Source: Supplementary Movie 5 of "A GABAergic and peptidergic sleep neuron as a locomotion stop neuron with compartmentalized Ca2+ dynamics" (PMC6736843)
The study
The authors use optogenetics, genetics and calcium imaging in Caenorhabditis elegans to ask what the single neuron RIS, known for its role in sleep, does during locomotion in adults.

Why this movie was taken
It shows the image-processing workflow used to measure calcium along the RIS axon in freely moving animals. RIS expresses the calcium sensor GCaMP6s (brighter when calcium rises). The stage tracks a red marker in the pharyngeal terminal bulb, not RIS, so the neuron rotates and shifts in the raw image. The gut is also fluorescent (unspecific signal). Eight panels show processing steps. Upper row, left to right: cropped raw image; binarization; repositioning of the soma; determining the axon's angular orientation. Lower row: reoriented raw image; masking of gut fluorescence; fitted parabola; region measured with rectangular ROIs perpendicular to the parabola. White in binary panels is a mask, not calcium. Recordings in the study last 60 s with 30 ms exposures; no clock or scale bar is visible. Genotype is not stated for this movie (probably wild-type background).

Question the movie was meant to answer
How does each processing step handle the neuron's changing position, orientation and shape, and is the same part of the cell measured in each frame?

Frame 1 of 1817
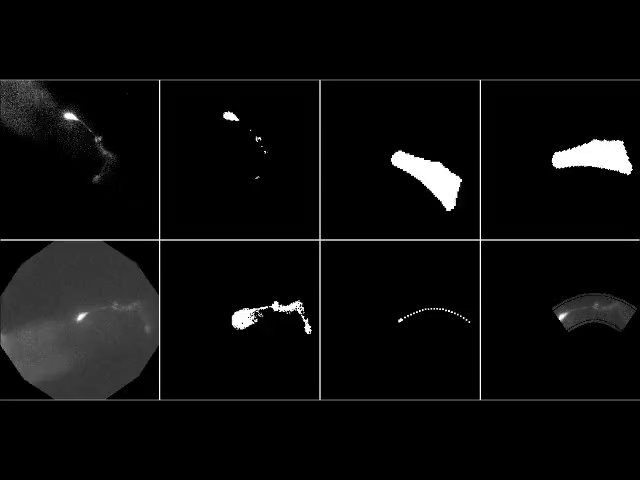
RIS is a single interneuron in the worm's head, with its cell body near the posterior pharynx and a process running forward into the nerve ring, where it meets the locomotion circuitry. From other work, RIS releases GABA and the neuropeptide FLP-11 and promotes sleep; here the question is what it does in a moving adult. Because calcium can rise in one part of an axon and not another, GCaMP6s must be followed along the process while the head bends.

At this moment the soma outshines its axon, probably largely because it holds more sensor, so one frame cannot give its calcium level. A thin neurite leaves the soma, reaches a brighter knot, possibly the branch region, then a fainter, diffuse stretch that bends sharply to a small bright end, probably within the nerve ring. Gut autofluorescence lies behind the soma, marking posterior.

The first threshold keeps the soma but breaks the dim axon into islands; the enclosing shape still recovers its direction, and after rotation and masking the gut is gone and the neurite is nearly continuous. The parabola follows the overall arch but smooths the distal bend, so the axon tip lies near the edge of the measured band and is the part most easily missed.

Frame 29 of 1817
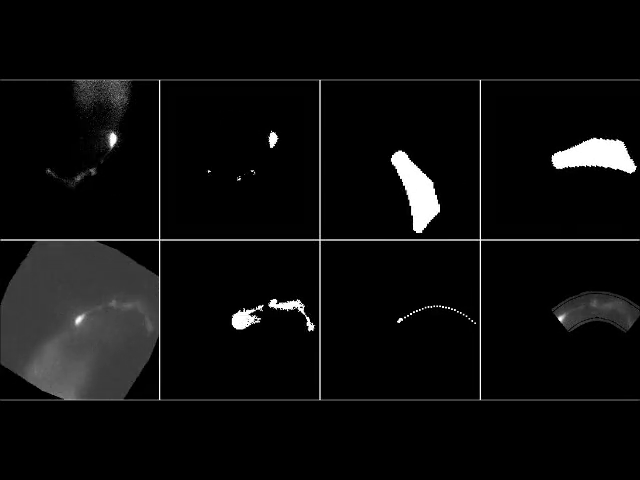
The worm swings its head through a large bend in roughly a second (if each movie frame is one recorded exposure), carrying RIS with it. From soma to tip, the axon turns by nearly a right angle, progressively and in one direction. The gut turns the same way but less: viewed relative to the axon, it moves from behind the soma toward the inside of the axon's curve. So the head is bending on the body as well as turning with it, probably because muscles on one side contract while the opposite side relaxes.

RIS itself keeps nearly the same arched outline once reoriented, so most of the raw motion is the head carrying the neuron. The soma stays anchored and the parabola changes little, so proximal and middle axon map to similar ROIs. The thin neurite next to the soma now breaks in the mask, which shows dim signal near threshold, not a lost process. No calcium change clearly stands out from motion or focus.

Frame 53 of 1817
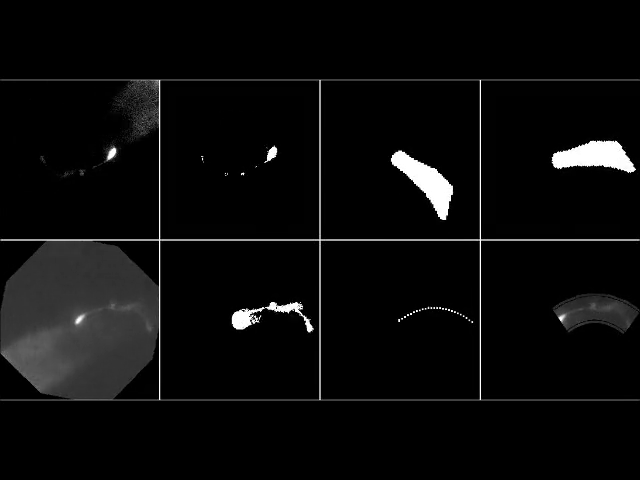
The worm's head bend is now easing as its body comes around behind it. The axon keeps turning in the same direction as before, but only by about 20 to 25 degrees, mostly early in the interval and then more slowly. The gut turns further, so relative to the axon it moves from the inside of the curve back toward a position behind the soma. Probably the muscles on the contracted side are relaxing as the bend passes backward along the body, though passive straightening could look similar.

RIS keeps its arch and sharp distal bend, and the parabola hardly changes, so the ROIs still cover corresponding parts of the cell. The thin neurite beside the soma is continuous in the mask again, supporting the view that the earlier break was a threshold effect. The middle axon looks thinner and fainter against the soma, but focus and display scaling vary between neighbouring frames, so this is not evidence of a calcium fall.

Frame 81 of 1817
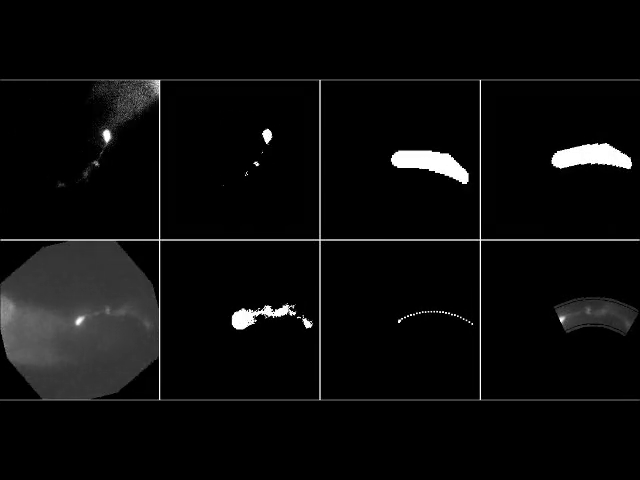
The head pauses, then swings back the opposite way, probably as muscles that were relaxed take their turn to contract. RIS holds its angle for about the first half of the interval. Its axon then turns back by roughly 50 degrees from its furthest point, steadily and still moving at the end. The gut turns about half as much and comes to lie almost directly behind the soma. Because the soma sits near one edge of the body, probably ventral, this position means the neck has passed through straight and now curves toward the soma's side. This reversal fits the alternating head bends of crawling, though one swing cannot show a rhythm or any RIS control of it.

RIS also changes shape: its arch flattens and the steep distal bend opens as the neck curves toward the soma's side, although a roll of the head could contribute. The parabola flattens with it, keeping the soma and knot in similar places along the measured band. The mask now breaks before the tip, so correspondence is least certain there. Dim signal or focus could explain that gap; no calcium change clearly stands out.

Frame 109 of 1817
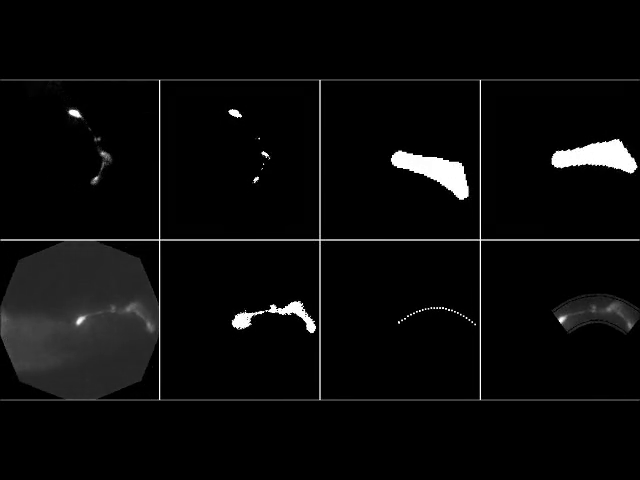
The worm's head keeps turning, and the front of the body turns with it. The axon swings about 60 degrees from soma to tip, mostly in the first half of the interval before slowing. The gut stays broadly behind the soma, so this looks more like the front of the animal being reoriented than the head bending alone. Another movie of this paper, which shows the same recording with the worm's speed, has the worm slowing here to less than half its earlier forward speed.

As the turn slows, the distal axon of RIS brightens abruptly. Its GCaMP6s signal roughly doubles against the soma within about 0.1 to 0.3 s and stays high, while the knot nearer the soma does not change with it. A rise confined to the nerve-ring part is best explained by a local calcium increase. The distal bend sharpens at about the same moment, so focus or roll may add to it, but the gut and knot do not sharpen or brighten in step. The other movie's colour-coded calcium also rises in the nerve ring here.

The mask now reaches the tip, so the earlier gap was not lost axon. The parabola steepens to follow the bend, but smooths its corner and leaves the tip at the edge of the measured band, where correspondence remains weakest.

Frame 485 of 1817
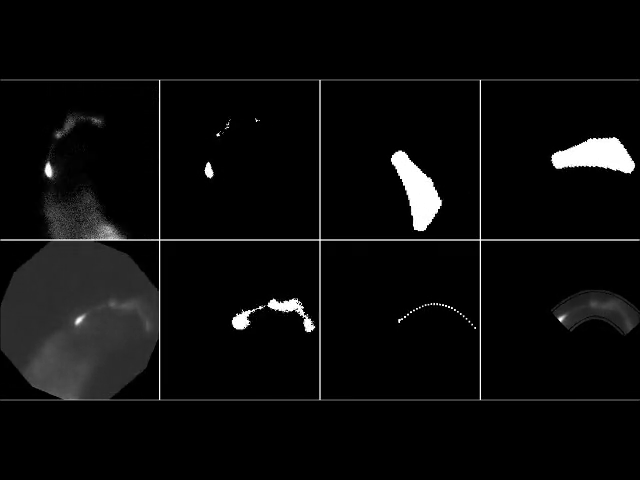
The worm first crawls through three full head bends, about 2.5 to 2.8 s apart, with the axon sweeping roughly 80 to 155 degrees each way and the gut following about a quarter of a second later. The distal brightening seen at the start persists through the first deep bend and fades over about 3 s, which argues against one posture causing it.

The head then stops alternating. The axon holds its direction for about a second, and the distal axon's GCaMP6s signal more than doubles against the soma within about 0.2 s, before any change in the knot. The knot brightens roughly a second later. Axon and gut now turn together, without the usual lag. The same recording elsewhere in this paper marks a near stop here, then about 1.2 s of backward crawling, with high calcium in the nerve ring and then the branch. A local RIS calcium rise as the worm stops is the simplest reading; the movie cannot show that it causes the stop.

Afterward the head swings about 180 degrees in 2 s, with the front body turning too. The neck bend ends no deeper than in the earlier cycles, so this is a turn after a reversal, with no sign of an omega turn.

RIS keeps its polarity in the analysis. The parabola briefly shortens in mid-turn, and the knot and middle axon end blurred together.

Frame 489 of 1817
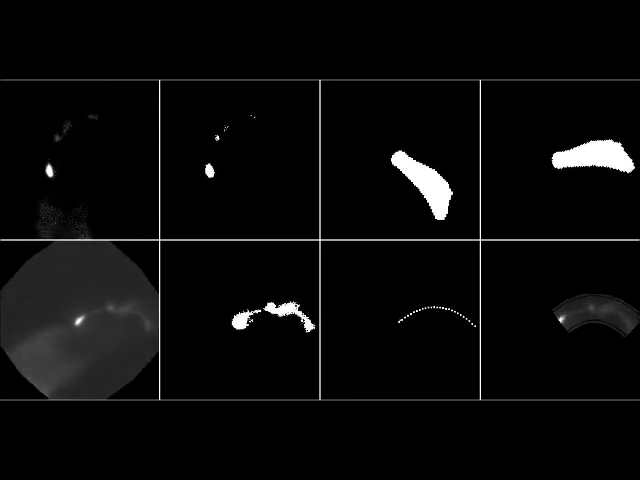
The worm's neck bend starts to ease, mainly because the front of the body is catching up with the head. In about 0.13 s, the angle between RIS's axon and the gut falls by roughly 15 degrees, while the axon itself turns only about 5 degrees against the surroundings. The gut turns more and moves from inside the axon's curve back toward a position behind the soma. The one-sided contraction of the turn is therefore probably passing backward or relaxing.

RIS's arch flattens slightly, and the parabola follows without changing length, so the ROIs map to nearly the same stretches. The knot separates again from the middle axon, which supports roll or defocus as the cause of their earlier blurring. The axon and gut both look fainter in the raw image, pointing to focus or display scaling rather than a fall in RIS calcium.

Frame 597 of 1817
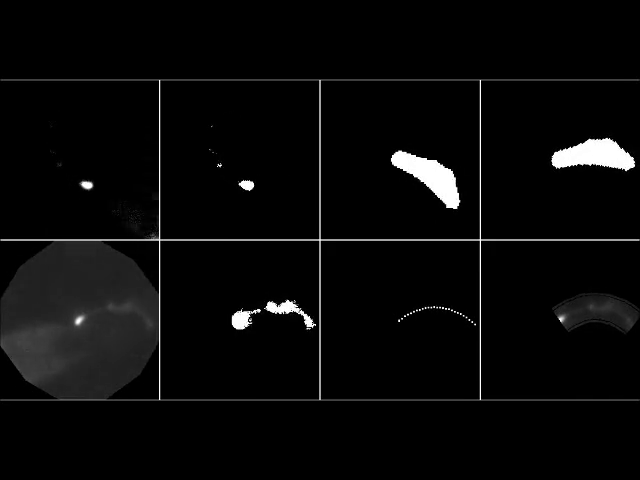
The worm releases the large turn and carries its head past straight toward the soma's side, then bends it again toward the inside of RIS's curve. Over roughly 3.6 s, the RIS axon first swings about 100 degrees, quickly at the start and then slowing. The gut comes to lie nearly behind the soma, which, with the soma at one body edge, means the neck curves toward that edge. After a pause in which the body catches up, the axon turns back by about 40 degrees and the inward bend returns, a little shallower than usual. The gut then follows, and the neck is close to straight at the end. The head thus leads and the body catches up, probably as muscle contraction alternates between sides and passes backward.

RIS's arch is flattest when the neck curves toward the soma's side and deepens with the inward bend, so neck bending probably flexes the axon. The parabola follows these changes with nearly constant length, keeping the ROIs in similar places. The mask opens a gap before the knot, and the axon stays faint against the soma. The same recording elsewhere in this paper shows a brief slowing near the start of this interval, but the distal axon shows no matching rise here.

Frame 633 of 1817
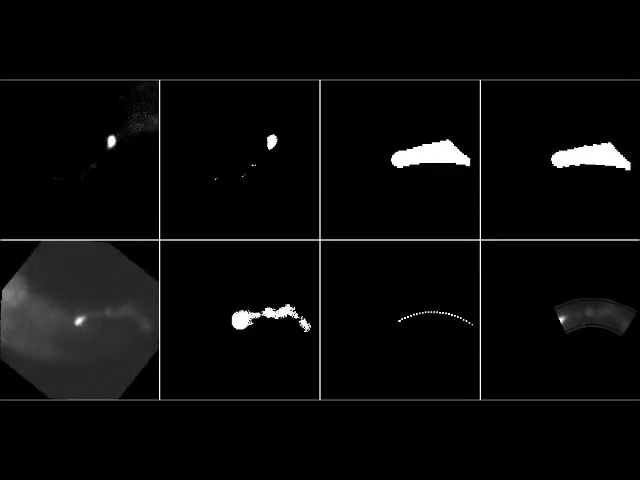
The worm swings its head to the side away from RIS's inward curve, and the front of its body follows. Over about 1.2 s, the axon turns roughly a quarter circle, slowly at first, then faster, and it is still moving at the end. The gut barely turns early on, so it passes from slightly inside the axon's curve to directly behind the soma; it then swings round with the neuron. With the soma at one body edge, this takes the neck from nearly straight into a strong bend toward the soma's side. Probably neck muscles on that side contract first, with the bend then reaching the body behind. Steering by the whole front of the animal could contribute.

RIS's proximal arch flattens as the neck bends this way, while its distal bend stays marked. The parabola becomes shallower but keeps nearly the same length, so soma and knot remain in similar ROIs; the distal corner is still smoothed. The neurite before the knot is continuous in the mask again, supporting a threshold cause for that gap. The axon stays dim beside the soma, with no clear calcium change.

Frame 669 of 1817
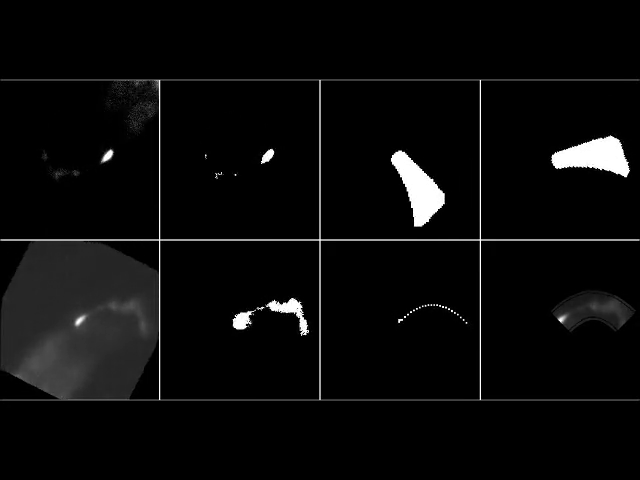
The worm reverses the last swing and bends its head toward the inside of RIS's curve, probably as neck muscles on that side contract and the opposite side relaxes. Over about 1.2 s, the axon first finishes its earlier turn, then comes back by roughly 45 degrees. The gut keeps turning the old way at first and follows only later, so the bend between axon and gut grows by nearly 60 degrees and the gut ends inside the axon's curve. The neck is flexing, rather than the whole front turning as one.

RIS's arch deepens and its distal bend sharpens as the neck flexes. The parabola steepens with it, but rounds off the corner, so distal ROIs match least well. The neurite beside the soma thins and breaks in the mask.

The middle and distal axon brighten late in the turn, to about one and a half times their earlier level against the soma within a fraction of a second, while the knot lags behind. The same recording elsewhere in this paper shows the worm slowing sharply at this point, so a modest calcium rise in the nerve-ring part is plausible. The soma's outline changes too, and roll or better focus could still contribute.

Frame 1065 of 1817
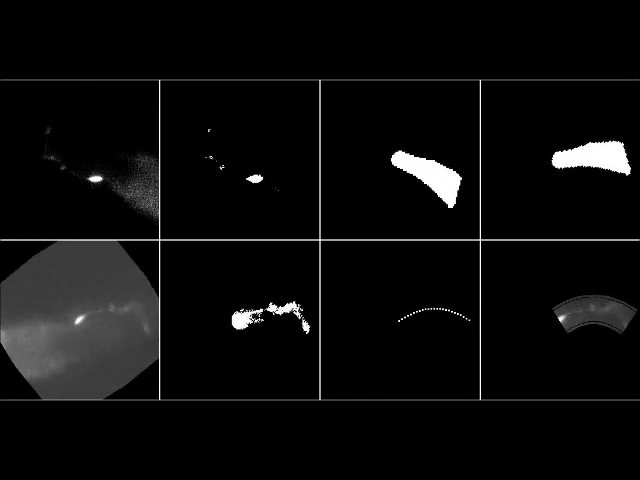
The worm swings its head back and forth in alternating bends of crawling, with deepest inward bends about 2.9 to 3.7 s apart. In the latest cycle the RIS axon sweeps roughly 125 degrees one way, then slightly further back. The gut reverses about a quarter of a second after the axon throughout, which supports a bend passing from head to body, as in forward crawling.

The distal axon brightens once on its own, midway through the second half of the interval. Its GCaMP6s signal doubles against the soma within about 0.1 to 0.2 s, while the knot stays level, then fades over about 2 s. It begins with the neck bent toward the soma's side, a posture passed in other cycles without brightening, and lasts into the opposite bend. Posture or focus alone therefore explains it poorly, and a local calcium rise is likely. The same recording elsewhere in this paper shows a brief slowing at this time.

RIS bends with the neck: its arch is deepest while the gut lies inside the curve and flattens as the neck curves toward the soma's side, with the parabola following. The neurite beside the soma breaks in the mask at deep inward bends and is continuous otherwise, so the gaps depend partly on posture. At the end the knot is distinct and the distal axon faint again.

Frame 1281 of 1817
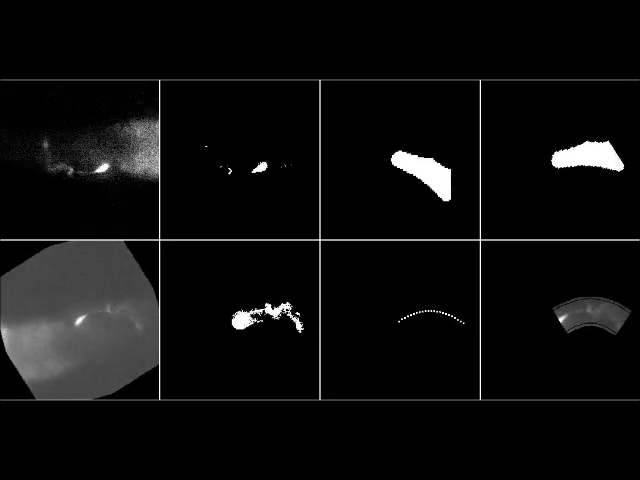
The worm keeps alternating its head bends, with a latest cycle of about 3.3 s, close to the ones before. This strengthens the reading of regular crawling bends. In that cycle the RIS axon sweeps roughly 90 degrees one way, pauses, swings back by about 115, and begins to reverse again. The gut moves from inside the axon's curve to directly behind the soma, so the neck bends to both sides, probably by alternating muscle contraction. In the last half second or so the axon nearly holds its direction while the gut swings round quickly, so the final inward bend is only about half as deep as usual. The same recording elsewhere in this paper shows the worm braking at this point and starting to back up.

RIS's distal axon stays faint and steady against the soma throughout, so this braking begins without a visible calcium rise there.

RIS's arch is deepest during inward bending and flattens during bending toward the soma's side, with the parabola following. The parabola shortens by nearly a fifth in one cycle, when the axon looks shorter and its tip is faint. Once, gut specks pass the threshold and broaden the enclosing shape, yet the axon is still oriented correctly. The proximal neurite stays nearly continuous through inward bending, weakening the earlier link between mask gaps and posture.

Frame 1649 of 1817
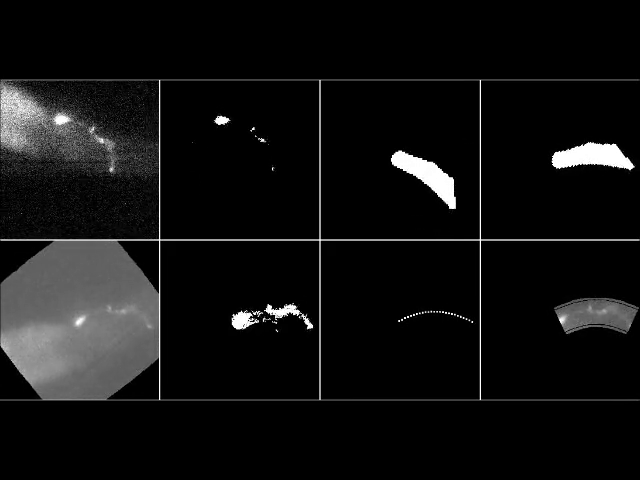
The worm interrupts its regular crawling. For the first 3.5 s or so the axon and gut turn together, and once the gut turns slightly first, the opposite of the usual order. The same recording elsewhere in this paper marks this as two bouts of backward crawling separated by about a second of forward movement. The head then swings about 200 degrees in some 2.6 s, reversing the heading, and alternating bends resume 3 to 4 s apart with the gut again lagging.

Between the two backward bouts, RIS's distal axon brightens from about 0.15 to over 0.4 of the soma within half a second. The knot rises only about a second later, and the distal signal fades over the next 3 s. A calcium rise in the nerve ring, followed by the branch, is the likely reading, because the neck posture hardly changes as it begins.

RIS's soma lies near one body edge, probably ventral, with the distal bend turning dorsally in the nerve ring. As the head bends toward the soma's side, the neurite before the knot shortens and the middle axon bunches up, then extends again; local compression probably folds it, though roll could contribute.

The ROIs fail briefly in one such bend: a background patch beyond the axon flips the parabola the wrong way up and the band misses the distal axon. A moment later the enclosing shape cuts off the tip and the parabola shortens and tilts.

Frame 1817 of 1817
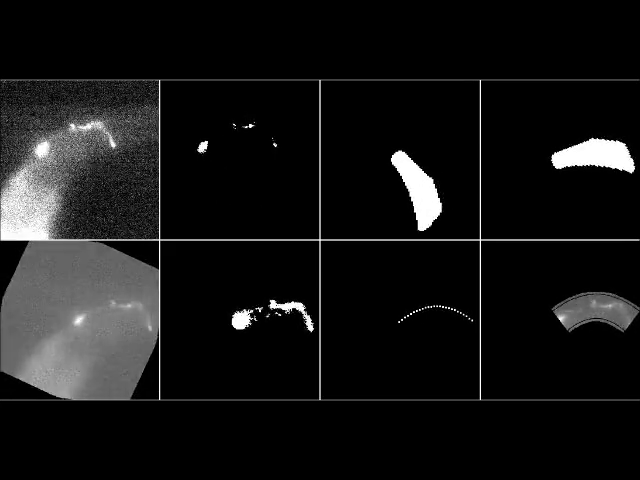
The worm pauses, then resumes bending. After a swing toward the soma's side, head and gut hold nearly still together for about a second, and the same recording elsewhere in this paper shows the speed falling to zero without a clear reversal. As the worm stops, RIS's middle and distal axon brighten strongly: the distal signal rises from about 0.27 to over 0.6 of the soma in roughly 0.8 s, and part of the axon outshines the soma, while the knot stays level. The whole gut looks dim then because the axon now sets the display range. The neck posture is steady as the signal peaks, so a calcium rise in the nerve-ring axon is the best explanation, with focus a minor possibility. It fades slowly but is still raised at the end.

The head then bends further toward the soma's side, with the axon sweeping about 95 degrees in 1.3 s, and returns, first slowly and then quickly, into an inward bend. The pause stretches the interval between deep inward bends to about 6 s.

RIS deforms as in the last cycle. The neurite before the knot is shortest and the middle axon most kinked when the soma's side is concave; the neurite lengthens by roughly a fifth and the kinks open as that side becomes convex. This favours neck bending squeezing and stretching the axon over chance roll. The stretched neurite breaks in the mask, probably because it is thin and dim. The parabola steepens with little change in length, so ROIs stay roughly matched, least so around kinks and the distal bend.

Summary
RIS is one interneuron whose axon runs from a soma near the posterior pharynx into the nerve ring. Other work links it to sleep; here the awake worm's head carries and bends it. The movie spans about 60 s (another movie of the same recording has 2000 frames at 30 ms). The worm mostly crawls with alternating head bends, whose inward peaks come 2.5–6.2 s apart. The gut turns about a quarter of a second after the axon, so the bend passes from head to body.

This pattern breaks at frames 393–445, 1277–1385 and 1677–1709, when head and body turn together. Another movie of this recording marks reversals in the first two periods and a stop in the third. The big turns before frames 485 and 1417 follow those reversals.

RIS's distal axon brightens abruptly against the soma near frames 100, 395, 655, 927, 1325 and 1675, then fades over seconds. These are probably local calcium rises in the nerve ring, each during slowing or stopping.

The kymograph shows the head bend relative to the gut, because the repositioned mask is already aligned with the body.

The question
Largely answered. Repositioning and rotation bring the soma to a common start despite very different raw orientations (frames 1, 81, 597, 1065 and 1817). Masking removes most gut signal, and the parabola usually keeps its length within about a tenth, following flatter (81) and steeper (1, 1065) arches.

The same broad regions are therefore measured in most frames, but not exactly the same points. The parabola rounds the distal bend and puts the tip at the band's edge (1, 109, 669), and shortens near 441 and 1175. It fails briefly near 1585, where a background patch turns it the wrong way up and the band misses the distal axon, and near 1595, where it is truncated and tilted. Mask gaps (597, 1817) do not necessarily break the ROIs. No fixed landmarks prove correspondence.

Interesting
First, the distal axon brightens without the knot or soma following at once, and in postures that pass elsewhere without brightening. Colour-coded calcium in the companion movie rises at the same times, though from the same recording. A later paper summarises RIS nerve-ring transients during adult locomotion pauses (PMC7053779). Confidence in local calcium is fairly high for the large events, low for the one near 655. Causality is open: the reversal near 1277 and slowings near 513 and 1457 show no clear rise. A calcium-insensitive fluorophore in RIS, imaged simultaneously, would exclude focus; silencing RIS would test cause.

Second, RIS's proximal neurite shortens and its middle axon kinks when the soma's side is concave, then extends by about a fifth (clearest after frame 1300). Confidence is moderate because roll also changes apparent length. Volumetric imaging with a membrane marker would measure true length.

Third, in the companion movie the branch signal rises about once per head bend, shortly before the deepest bend toward the soma's side. My own measure of the knot here does not clearly show this, so calcium, compression and ROI shift remain possible. Imposed bends in paralysed worms would separate them.

